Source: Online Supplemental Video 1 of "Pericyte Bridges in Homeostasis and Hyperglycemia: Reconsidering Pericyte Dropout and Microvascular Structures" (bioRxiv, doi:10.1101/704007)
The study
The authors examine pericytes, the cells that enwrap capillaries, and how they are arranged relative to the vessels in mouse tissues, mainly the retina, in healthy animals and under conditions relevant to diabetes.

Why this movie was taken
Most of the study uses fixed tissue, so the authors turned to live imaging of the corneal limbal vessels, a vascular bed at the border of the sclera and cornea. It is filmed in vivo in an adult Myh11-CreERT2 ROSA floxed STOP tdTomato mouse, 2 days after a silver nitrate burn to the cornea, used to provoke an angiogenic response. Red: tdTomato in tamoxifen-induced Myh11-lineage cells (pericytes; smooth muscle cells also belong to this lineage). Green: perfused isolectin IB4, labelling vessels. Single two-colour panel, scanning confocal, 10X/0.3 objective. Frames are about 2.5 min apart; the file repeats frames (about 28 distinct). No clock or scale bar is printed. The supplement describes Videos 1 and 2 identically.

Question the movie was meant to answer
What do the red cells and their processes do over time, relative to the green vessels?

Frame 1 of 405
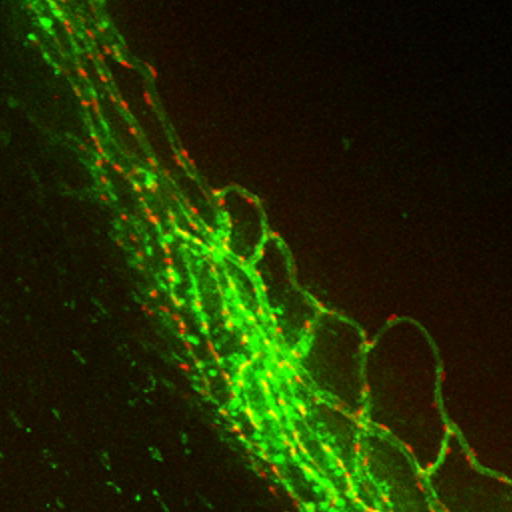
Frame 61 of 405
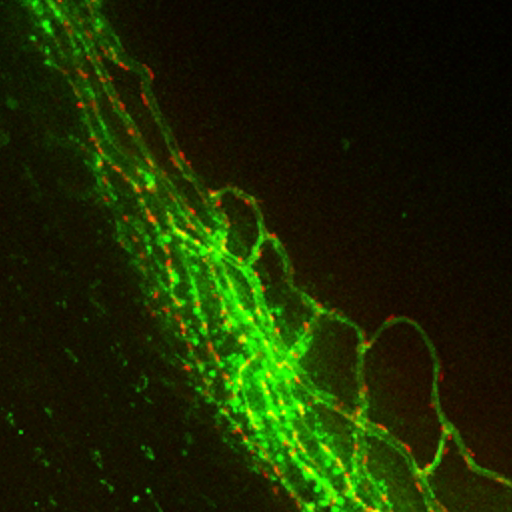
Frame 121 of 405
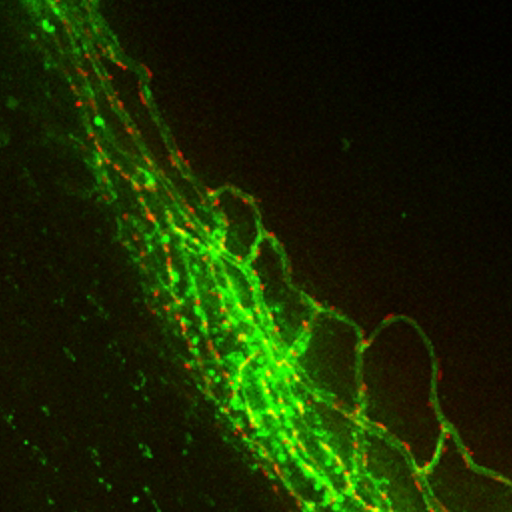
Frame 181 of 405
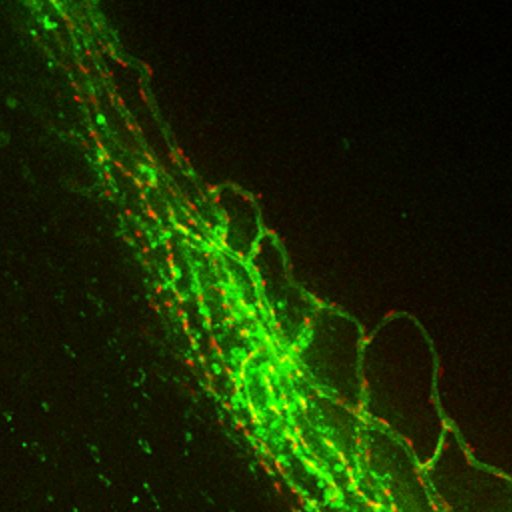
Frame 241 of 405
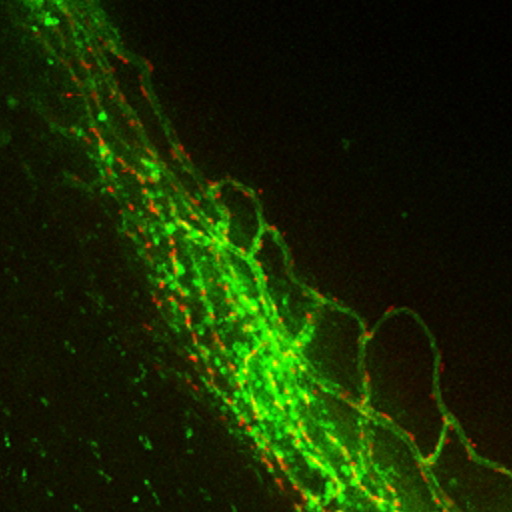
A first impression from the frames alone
A crosswise mural link between neighbouring vessels stretches into a tail and loses visible contact. Frames show: a tdTomato-positive cell is linked to a mural cell on the next vessel at the start and moves outward, fastest at about 32-38 min. Its process thins, and from about 45 min only a short tail points back. Neighbouring cells hold their spacing. Inference: a bridge-like link can be strained and released in tens of minutes, so fixed tissue would catch such links at arbitrary stages. Whether the cell pulls, is pulled, or loses adhesion is open.

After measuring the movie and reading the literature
Vessel-wrapping cell leaves its vessel trailing a tail
In about an hour, one cell on the wall of a tiny eye vessel moves roughly 20 micrometres outward while the thin strand that seemed to join it to a neighbouring cell fades to a short tail; the source paper already pictures this same cell.

Limbal pericytes sit on vessels at the corneal border. The lead was that one of them, linked crosswise to a mural cell on the next vessel, moves outward, draws the link into a tail and loses visible contact.

The tests that would settle true separation (z-stack, 3D registration, membrane and basement-membrane labels) cannot be run on this single-plane file. What can be tested was, on one cell in one of two movies.

The event is there. Of 27 distinct images, the first shows a cell on the outermost vessel with red signal continuous to a mural cell 10 px away. It lies in the upper scleral-side margin, not beside the dense knot. Separation stays at 12-17 px until 35 min, jumps 5.9 px in the next frame and reaches 33 px at 65 min. Against four neighbouring mural cells it moves 23 px; all four end within about 3.5 px. One neighbour on its own vessel slides 7.5 px, so not every neighbour holds its place. Tissue drift of 7-10 px falls in the same interval, but outward steps do not follow drift speed (r = -0.13), and the cell moves on after drift has stopped.

The strand fades from 42-67 grey levels to 28 at 45 min and to background near 20 from 52.5 min, with agreement from parallel control lines. A proximal tail of at least 8 px persists, so what is lost is the visible distal part.

The interpretation is partly supported. Fading within tens of minutes is seen. Strain is not: the partner shows no recoil. Release is inferred, since a process may be too thin or out of focus for a 10X/0.3 objective, and the first frames could show two touching cells. The cause of movement is untested.

The source paper already shows this. Fig. 7A is the same cell at the same stages, tail included, under a legend stating that pericytes detach processes and migrate off vessel; the text gives minutes as the timescale and offers movement as a source of bridges. Left as new are the numbers and the fading strand to the neighbour.

I first suspected that the cell hands over to a red spot lying ahead of it. A closer test found continuity clearly in only 4 of 27 frames and separation at the end; part of my earlier signal was soma halo. This is kept only as a weak possibility.

Movie 2 shows no clear repeat, but drift and focus change make it a poor test.

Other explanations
1. Focus or tissue drift mimics the motion (about 10%). For: drift in the same interval; scleral-side cells brighten later. Against: neighbours move at most 7.5 px, no correlation with drift speed, motion continues after drift stops, the cell changes shape.
2. The cell moves but the tail still reaches the neighbour, out of focus or too thin to detect (about 35%; compatible with the best explanation). For: 10X/0.3, M dims from 137 to 93, proximal tail persists. Not excluded.
3. Two touching cells rather than a bridge at the start (about 25%, for the identity of the link). For: only 10 px apart at 0 min. Against: a strand is visible between them at 15-40 min.
4. A motile non-mural labelled cell or a rounding, dying cell (about 10%). For: round soma and satellite dot; detached Pdgfrb+ cells died in tumours. Against: starts on the vessel, lineage label.

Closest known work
Nearest: the source preprint 10.1101/704007 (opened): same cell, same conclusion. Left as new: only measurements and the fading strand towards the neighbour.
PMC12321763 (opened in passages): review of bridging pericytes; lists migration/detachment, nanotubes and regression as readings; no live record of a link being lost in the passages read.
PMC7519078 (opened in passages): Myh11+ mural cells leave retinal vessels after chemical burn; fixed tissue, one month.
PMC6018425 (opened): live tumour imaging; pericytes disperse along vessels, detached Pdgfrb+ cells die; hours, other tissue.
PMC6045577 (opened): live wounded mouse cornea; reports NG2+ cells restricted to vessels.
PMC11709874 (opened): weekly brain imaging of Myh11 pericytes in hyperglycaemia; no detachment event.

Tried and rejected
Candidates beside the dense knot: static or only coming into focus. Blind tracking for other leaving cells: top hits 10.8 px (movie 1) and 10.5 px (movie 2), but it lost the known cell at its fast step, so it is not used as a negative. A failed script was rewritten. Background-sd score for the link dropped because other cells entered the background box; control lines used instead. Hand-over to the spot ahead: largely rejected by radial profiles.

